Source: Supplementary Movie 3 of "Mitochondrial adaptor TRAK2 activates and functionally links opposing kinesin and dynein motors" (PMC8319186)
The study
The authors express tagged motors and adaptors in COS-7 cells, lyse the cells, and use TIRF microscopy to film single molecules from the lysate on microtubules in a flow chamber at 37 °C. They ask how TRAK2, which links motors to mitochondria, affects kinesin-1 and dynein.

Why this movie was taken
It is the condition with added TRAK2 in a test of full-length mouse KIF5C (a kinesin-1); a companion movie shows KIF5C expressed without added TRAK2. Here the lysate contains Myc-KIF5C-Halo labelled with TMR (red) and HA-TRAK2, which is not fluorescently labelled. Cyan shows surface-attached dynamic microtubules, grown from stabilised seeds with free tubulin; seeds and free tubulin carry the same label. No intact cells are in view. Single merged panel. Methods give 4 frames per second for the motor channel and one frame every 10 s for microtubules. Printed clock (min:s) runs from 00:00 to 00:39. Scale bar 5 µm. Microtubule ends are not labelled in the frames.

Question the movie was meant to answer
How do KIF5C particles behave on microtubules when TRAK2 is co-expressed?

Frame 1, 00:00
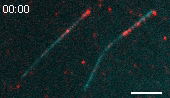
Kinesin-1 is meeting dynamic microtubules outside the cell, in lysate. Each KIF5C motor is a dimer whose two heads hydrolyse ATP as they step in turn along the lattice, normally toward the plus end. In other work, free kinesin-1 is mostly folded and autoinhibited, its tail holding back the heads until cargo or an adaptor binds. TRAK2, which links the motor to mitochondria in cells, might open KIF5C, keep it on its track, or both. TRAK2 carries no dye here, so its presence on any given particle can only be inferred, and motor behaviour has to be judged against the companion movie.

At the start, KIF5C already occupies both microtubules, each roughly 15 µm long or a little more. The straight one carries a bright accumulation at one end, plus a spot and fainter signal along its shaft. The bent one has a spot at one end and a large cluster partway along, probably several motors together. The loaded ends may be plus ends where motors arrive and linger, but one frame cannot show direction, and stuck aggregates would look similar. Particles away from the filaments are probably adsorbed to glass, a useful immobile reference. Whether the bound motors are walking, paused or stuck is still open.

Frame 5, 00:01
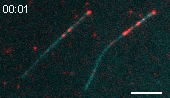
KIF5C is binding these microtubules in more than one state. On the straight one, the shaft particle advances roughly 0.4 µm in about a second toward the motor-loaded end, as expected for a motor stepping toward a plus end there, but slower than the 0.6–1 µm/s typical of active kinesin-1 in other work. This is one short displacement, and diffusion along the lattice could mimic it. A second particle brightens just behind it, probably from new binding or merging of dim motors.

Next to that end, the trailing part of the accumulation fades while the tip spot persists. It separates from the tip rather than clearly joining it, so detachment is more likely than arrival. On the bent microtubule, the large cluster, the spot ahead of it and the end particle hold position, either paused or stuck, although a fainter particle near the bend may be creeping the same way.

One correction: many off-filament particles come and go within this second, so only the persistent ones serve as an immobile reference.

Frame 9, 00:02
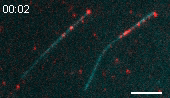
KIF5C is still moving on one microtubule while its neighbours hold their places. On the straight filament, the leading shaft particle gains roughly another 0.4 µm toward the motor-loaded end, while the particle behind it stays put, so their gap widens. Two successive advances in the same direction favour stepping over diffusion, though this one is uneven, mostly an early shift then a near pause. TRAK2 might steady such a motor, but nothing here shows that it is bound.

On the bent microtubule the large cluster remains anchored. A motor appears just ahead of the leading shaft spot and dims, and another appears behind the cluster by the end; new binding is likelier than tracked arrival.

The end particle stays in place, then swings about 0.4 µm sideways, with nearby shaft motors offset the same way. This probably reflects flexing of a loosely held tip, since tubulin is imaged too rarely to follow it.

The faint particle near the bend slips back about 0.4 µm and fades, undoing most of its earlier creep. A weakly bound motor diffusing along the lattice fits this better than one stepping.

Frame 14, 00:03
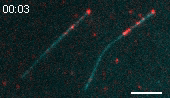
KIF5C now alternates between advance and pausing on the straight microtubule. The trailing shaft motor, previously static, moves steadily about 0.4 µm toward the loaded end, while the leading one barely moves until a late shift of roughly 0.2 µm, so their gap narrows. A common direction fits stepping toward a plus end there, still slower than usual for active kinesin-1; obstacles or poorly engaged heads could explain the pauses.

On the bent microtubule, the end motor swings back about 0.5 µm and realigns with the tubulin. Shaft spots follow less the nearer they lie to the static cluster, and the straight filament's tip stays put, strengthening the case for thermal flexing of a loose end over motor transport.

The small motor behind the cluster merges or detaches; another ahead binds only briefly. A new KIF5C particle lands near the unloaded end and remains, its direction not yet readable.

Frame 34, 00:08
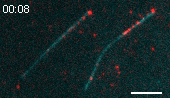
KIF5C now makes sustained runs on both microtubules. On the straight one, the leading shaft motor advances about 2.3 µm in 5 s toward the loaded end, through slow and fast phases without an evident reversal, and stops short of the tip accumulation. This makes processive stepping much likelier than diffusion and strengthens the case for a plus end there. Its mean, near 0.5 µm/s, is modest for kinesin-1. A dimmer motor appears nearly 10 µm behind the tip in the first second and walks about 3.8 µm the same way in 4.5 s without a clear stop. Its pace, roughly 0.85 µm/s, fits active kinesin-1, so the leader's slowness is not a property of the whole track.

On the bent microtubule, a motor appears near the unloaded end at about 00:05, moves about 1 µm toward the loaded end in a second, then creeps some 0.4 µm more. Another ahead of it gains about 0.9 µm and fades. The motor I said had stayed near that end is lost early.

The large cluster stretches and resolves into separate spots. Its rear stays anchored while signal appears farther forward, so a motor has probably walked out, although new binding could contribute.

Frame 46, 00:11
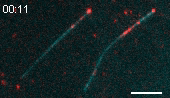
KIF5C now delivers itself to a microtubule end and stays there. On the straight filament, the leading shaft motor resumes after its pause about 1.3 µm short, covers roughly 0.8 µm in the first second, and merges with the tip accumulation. That speed fits active kinesin-1. The accumulation remains bright afterward, so at least part of it is probably built by motors that arrive and release slowly. Whether TRAK2 slows that release cannot be read here.

Behind it, the long-distance walker keeps going, gaining about 2 µm in 3 s and ending roughly 3.7 µm short of the tip. It brightens as it reaches a stretch already holding dim motors, probably because they overlap. Another motor, about 1.5 µm behind the tip, holds still.

The bent microtubule adds to its own polarity cue: the motor near the unloaded end waits about a second, then advances about 1 µm toward the loaded end, mostly in an early burst. A faint motor also seems to close on the large cluster from behind, which would suggest queueing, though new binding could look alike. The cluster, the spot ahead and the end particle remain in place.

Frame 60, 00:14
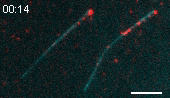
KIF5C is feeding the tip of the straight microtubule a second time. The motor that had held still about 1.5 µm short now closes on the accumulation over roughly 2 s and becomes indistinguishable from it. The long-distance walker behind gains about 1 µm in just over a second and then halts roughly 2.6 µm short, ending a run of about 7 µm in 9 s, near 0.8 µm/s. Such length is more than the micron or so typical of free kinesin-1; in other work the related adaptor TRAK1 lengthened KIF5B runs to several microns (PMC7305210). Another weaker signal soon holds the position left near the tip, from new binding or unresolved arrival. Repeated delivery makes a motor-built tip pool more convincing.

On the bent microtubule, the motor near the unloaded end advances about 1.5 µm in 3 s, with pauses, again toward the loaded end. A second motor appears at the bend and stays. Others come and go just behind the large cluster, so the queueing I suggested there remains unproven; the cluster stays anchored.

Both loaded tips finally swing sideways by about 0.3 µm while a glass-bound particle stays put, pointing to flexing rather than stage drift. TRAK2's own presence remains unseen.

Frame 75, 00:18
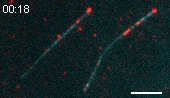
KIF5C now mostly holds its place, although one motor probably catches up with another. On the straight microtubule, the motor that had run and halted stays about 2.5 µm short of the tip for some 4 s. That gap is too long for queueing directly against the tip pool; a local obstacle or a bound but non-stepping state is more likely. Signal from a dim stretch about 2 µm behind it appears to advance some 1.5 µm in under 2 s and merge with it, and the halted spot brightens. Queueing at this site is therefore plausible, though overlapping landings blur the track. The weaker signal ahead fades without a clear arrival, yet the tip accumulation persists, supporting slow release.

On the bent microtubule, the motor that set out from near the unloaded end is still bound but dim, creeping only about 0.5 µm. The one I said would stay at the bend is lost after about a second; the persistent particle nearby sits off the filament. The cluster, the spot ahead and the end pool remain. New KIF5C appears near the unloaded end in the last second, probably newly bound, as does a bright particle midway along the straight filament.

The straight tip finally swings about 0.4 µm, and its paused motor shifts with it, again suggesting flexing.

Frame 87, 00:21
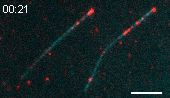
KIF5C restarts from its stopping site and makes a third visible delivery to the straight tip. A motor separates from the halted spot at once, lingers for about a second roughly 1.6 µm short, then covers the remaining distance in about another second and merges with the pool, some 2 µm in 2.5 s. The pool then looks longer toward the rear, as expected if the arrival stacks behind the motors already there. The halted spot more than 2.5 µm short dims for a while but persists, so probably one of several motors there left. Whatever stops them, perhaps a lattice defect or an immobile bound protein, can be escaped.

On the bent microtubule, the motor newly seen near the unloaded end remains bound and advances about 1 µm in 3 s, slowly at first and faster near the end. The fainter motor ahead, which had been creeping, speeds up and probably moves about 1.6 µm to the bend. Both head toward the loaded end, supporting a plus end there. The large cluster's rear, the spot ahead and the end pool hold their places.

The bright midway particle I called newly bound vanishes within half a second, so it made only a brief encounter. TRAK2's role remains unseen.

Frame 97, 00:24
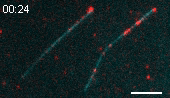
KIF5C keeps walking on the bent microtubule while its parking sites exchange motors. The motor near the unloaded end, still bound since the last interval, advances about 1.7 µm in 2.5 s toward the loaded end: an early burst, about a second's pause, then another advance. A dimmer motor appears behind it and stays nearly still for about a second, so it has probably just bound and is not following. Around the bend two faint KIF5C signals each creep about 0.5 µm the same way, one just below it and one just beyond. The signal beyond appears about 0.8 µm ahead of the last motor seen there within a quarter-second, too far for stepping, so new landing is likelier than a motor crossing the bend.

The large cluster remains anchored, but signal briefly bridges the gap to the spot ahead, which then stays larger. This suggests a motor moved up and stalled there, making traffic build-up more plausible.

On the straight microtubule, the paused motor dims without advancing, from detachment of one of several motors or dye bleaching. Another lands behind it. The tip pool becomes compact again, so the backward stacking I suggested did not last. TRAK2's contribution remains unseen.

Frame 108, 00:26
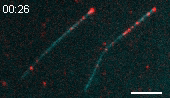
KIF5C now appears to leave a crowded site, so a stop there need not be permanent. On the bent microtubule, the spot ahead of the cluster shrinks after about a second as a motor appears beyond it, roughly 1.5 µm short of the end pool, then creeps about 0.3 µm closer. A stalled motor has probably escaped, although a fresh landing is possible. This makes the traffic build-up I suggested brief; the cluster's rear remains anchored.

The motor nearest the unloaded end walks about 0.8 µm toward the loaded end, mostly in the first second, then slows and dims, from bleaching or loss of a partner. Two motors around the bend also creep roughly 0.5–0.7 µm the same way, so the bend does not obviously stop them.

On the straight microtubule, the tip pool persists and shaft signals mostly hold position. One midway is lost quickly, while KIF5C newly appears near the unloaded end. TRAK2's role remains unseen.

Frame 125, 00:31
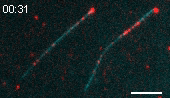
KIF5C now delivers itself to the bent microtubule's loaded end, as it had on the straight one. The motor last seen more than 1 µm short closes in over the first 1–2 s and becomes indistinguishable from the end pool, which remains and later looks larger. This strengthens the case for a plus end there and for a pool fed by walking motors, although direct binding may add to it. The pool's final sideways swing of about 0.4 µm fits tip flexing.

Farther back, the two motors around the bend travel about 1.5–1.7 µm in a little over 4 s. The leader halts just behind the anchored cluster, making the queueing I had left unproven more plausible. Below the bend, another motor creeps about 0.6 µm and brightens.

On the straight microtubule, the motor near the unloaded end creeps about 0.9 µm toward the loaded tip and dims early. Nearer the tip, a motor about 1.8 µm short probably moves into the pool within the first second, and its old position becomes bright again toward the end, by new binding or unresolved arrival. The site roughly 3 µm short stays occupied throughout, so this is a lasting parking place and not a brief stop. TRAK2's role remains unseen.

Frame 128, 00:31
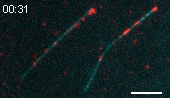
KIF5C keeps stepping on the bent microtubule while its crowded sites barely change over these three-quarters of a second. Below the bend, one motor advances about 0.5 µm toward the loaded end, with much of the movement coming late. That pace fits active kinesin-1, although merging with the faint signal just ahead could exaggerate the jump. A dimmer motor behind it vanishes, probably by detaching. The one halted behind the anchored cluster stays put but dims, so queueing there remains possible. The end pool swings back about 0.3 µm while a glass-bound particle holds still, and this reversal again favours flexing over transport.

On the straight microtubule, a midway motor probably gains about 0.3 µm toward the loaded tip, but the motor nearest the unloaded end holds its place. KIF5C signal brightens roughly 3 µm short of the tip, close to where an earlier motor paused, with another still about 2 µm short. This supports a local obstacle, though new binding may explain the brightening.

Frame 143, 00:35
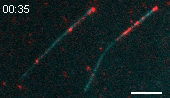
KIF5C is now loading onto the straight microtubule faster than it clears, and what it loads moves slowly. A bright motor shows up within the first second and then creeps roughly 0.9 µm toward the loaded tip in under 3 s, ending nearly 5 µm short. The earlier midway motor advances about 0.5 µm at first, then lingers dimly some 2 µm or more behind the newcomer for about 2 s before it is lost, so the bright motor is a separate one, probably just bound. Motors ahead, about 2 and just over 3 µm short, hold position and then dim, while the tip pool persists. The motor nearest the unloaded end pauses about 2 s, then gains roughly 0.5 µm.

On the bent microtubule, the motor below the bend advances briefly, dims and is lost, from detachment or bleaching. The one that had halted behind the anchored cluster fades, while the next one past the bend creeps about 0.8 µm up toward that place. Signal then reaches the cluster's rear and finally bridges most of the gap to the spot ahead. Crowding is therefore returning there, by stepping or new landings. TRAK2's role remains unseen.

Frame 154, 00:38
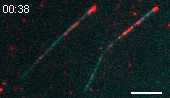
KIF5C now spreads out along one crowded stretch and keeps rebinding others. On the straight microtubule, the bright motor that had landed nearly 5 µm short creeps only about 0.3 µm over the first 2 s. Its single spot then gives way to a dimmer string reaching over 1 µm nearer the tip, with signal behind it too. Several motors parting at different speeds could explain this, but overlapping new landings could as well. The motor nearest the unloaded end waits about 1 s, then advances roughly 0.8 µm and dims. The tip pool persists and finally looks larger, without a traceable arrival.

On the bent microtubule, the bridge between the anchored cluster and the spot ahead breaks up within about a second, so that crowding was again brief, although the cluster later lengthens forward once more. KIF5C appears at the bend midway through and stays, probably newly bound; a faint motor near the unloaded end is lost, and another binds nearby later. TRAK2 remains unseen.

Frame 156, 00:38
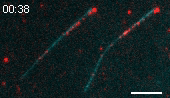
Most KIF5C holds position over this half-second, but one dim motor on the bent microtubule is on the move. It lies below the bend and advances about 0.6 µm toward the loaded end, near 1 µm/s, a pace that fits active kinesin-1 although the track is short. Farther on, the cluster's forward extension thins, leaving a motor in the gap before the spot ahead. Its position barely changes, so loss or bleaching of neighbours explains this better than an advance. The cluster's rear stays anchored, and the motor at the bend dims in place.

On the straight microtubule, the rearmost spot of the string shifts about 0.3 µm tipward, which could be the start of stepping. KIF5C also appears about 1.5 µm ahead of the motor nearest the unloaded end while that motor stays put, so it has probably just landed.

Both tips swing sideways by 0.2–0.3 µm, carrying nearby shaft motors on the straight filament, while a glass-bound particle stays fixed: flexing again. The bent filament's end pool broadens without a traceable arrival, so the broadening may be tip motion or direct binding. TRAK2's effect still depends on comparison with the companion movie.

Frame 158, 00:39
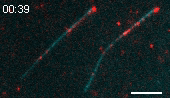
KIF5C is still stepping on both filaments while most bound motors hold position, so walking and retained motors share the same tracks. On the bent microtubule, the motor just below the bend advances roughly another 0.5 µm in half a second toward the loaded end. About 1 µm/s fits active kinesin-1, although so short a track remains provisional. The motor at the bend, the cluster and the spot ahead stay put. The motor in the gap between them fades in place, again favouring loss or bleaching over advance. Faint KIF5C signals become clearer about 2.6 and 1.5 µm short of the end pool, probably new landings.

On the straight microtubule, the front of the string fades while its rear spot advances about 0.4 µm, in two similar shifts that continue its earlier movement. This pace, near 0.8 µm/s, is normal for a stepping motor, although it overlaps other signals and new binding could add to it. Both end pools persist, consistent with slow release. Whether TRAK2 promotes these runs or this retention cannot be decided without the companion movie.

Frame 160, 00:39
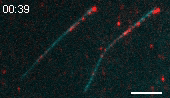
KIF5C ends the movie still walking on both filaments while most bound motors stay put. On the bent microtubule, the motor just below the bend probably advances another 0.5 µm in half a second, in two similar steps toward the loaded end. This brings its run to about 1.7 µm in 1.5 s and makes the active kinesin-1 pace I called provisional more convincing. KIF5C also appears about 1 µm behind it, too suddenly to trace, so probably newly landed. The motor farther along at the bend fades in place, while the cluster's rear and the spot ahead hold position. The end pool broadens without a traceable arrival, so direct binding or tip flexing could explain it.

On the straight microtubule, the string's rear spot advances about another 0.4 µm tipward, bringing its run to roughly 1.1 µm in 1.5 s. It is moving into a stretch where the earlier bright motor crept, so the slow pace there was not forced on every motor. A spot becomes distinct about 2.4 µm short of the tip and then holds, close to earlier stopping places, supporting a local obstacle. TRAK2's role still requires the companion movie.

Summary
KIF5C, a kinesin-1, uses ATP-driven stepping to walk along microtubules, normally toward plus ends, here in lysate also containing unlabelled TRAK2. At 00:00, motors already occupied one end of each filament and sites along both shafts. On the straight microtubule, one motor ran about 4 µm and joined the tip pool by 00:10; a second walked about 7 µm between 00:04 and 00:13, then halted short of the tip. Further motors reached that tip near 00:13, 00:21 and, probably, 00:28. On the bent filament, motors moved toward the loaded end in bursts and slow creeps throughout, and one left the spot ahead of the cluster and joined the end pool by about 00:28. The large cluster stayed anchored, while signal ahead of it spread, bridged and broke up. Traceable runs shared one direction on each filament, making the loaded ends probable plus ends. Both pools persisted and brightened, fed partly by walking motors, with direct binding and exchange possible. Brief sideways swings were probably filament flexing.

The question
With TRAK2 co-expressed, KIF5C lands repeatedly, walks in one direction with frequent pauses, gathers at local sites and accumulates at one microtubule end. Averages ranged from about 0.3 to 0.85 µm/s, with bursts near 1 µm/s. About a dozen runs of 1 µm or more can be followed on roughly 35 µm of microtubule in 40 s. In the companion movie without added TRAK2, I find three such runs on about 65 µm, each near 1 µm/s, mostly brief contacts otherwise, and no end pool, although labelled particles are plentiful on the glass. The contrast supports TRAK2 promoting KIF5C movement. It does not show how: TRAK2 is unseen, these are single representative fields, and motor levels may differ. The best evidence here is the 00:04–00:13 run, the arrivals near 00:10, 00:13 and 00:21, and the bent-filament run at 00:18–00:25. Crowded, faint motors remain partly untraceable.

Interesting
1. The loaded ends elongate, by about 0.6–0.9 µm in 40 s on each filament, while the opposite ends change by about 0.2 µm. Their pools move outward with them and gain about half (straight) to three-quarters (bent) in brightness. KIF5C may remain on growing plus ends by renewed walking or exchange. Faster growth independently supports these being plus ends. Confidence is moderate, since flexing and sparse tubulin imaging blur length. Polarity-marked seeds, faster tubulin imaging and photobleaching of the tip pool would test this.

2. The cluster, the spot ahead and two sites about 1.5–2 and 2.5–3 µm behind the straight tip keep fixed places on the lattice even as the tip grows away, and some motors arriving there later move on. Lattice defects, bound lysate proteins or inactive motors could create them. Confidence is high for recurrence, low for cause. Compare purified proteins, and mark damaged lattice with differently labelled tubulin.

3. Motors here are often slower and more pausing than the few in the companion movie, yet some stay bound for many microns. In other work, the related adaptor TRAK1 tethered KIF5B to microtubules, lengthening runs while slowing it and adding pauses (PMC7305210). TRAK2 might act alike, but crowding alone could also slow motors, and another study found TRAK fragments need MAP7 for robust kinesin motility (PMC10011603), so lysate cofactors may matter. Confidence is moderate for pausing, low for mechanism. Image labelled TRAK2 with wild-type and constitutively active KIF5C.

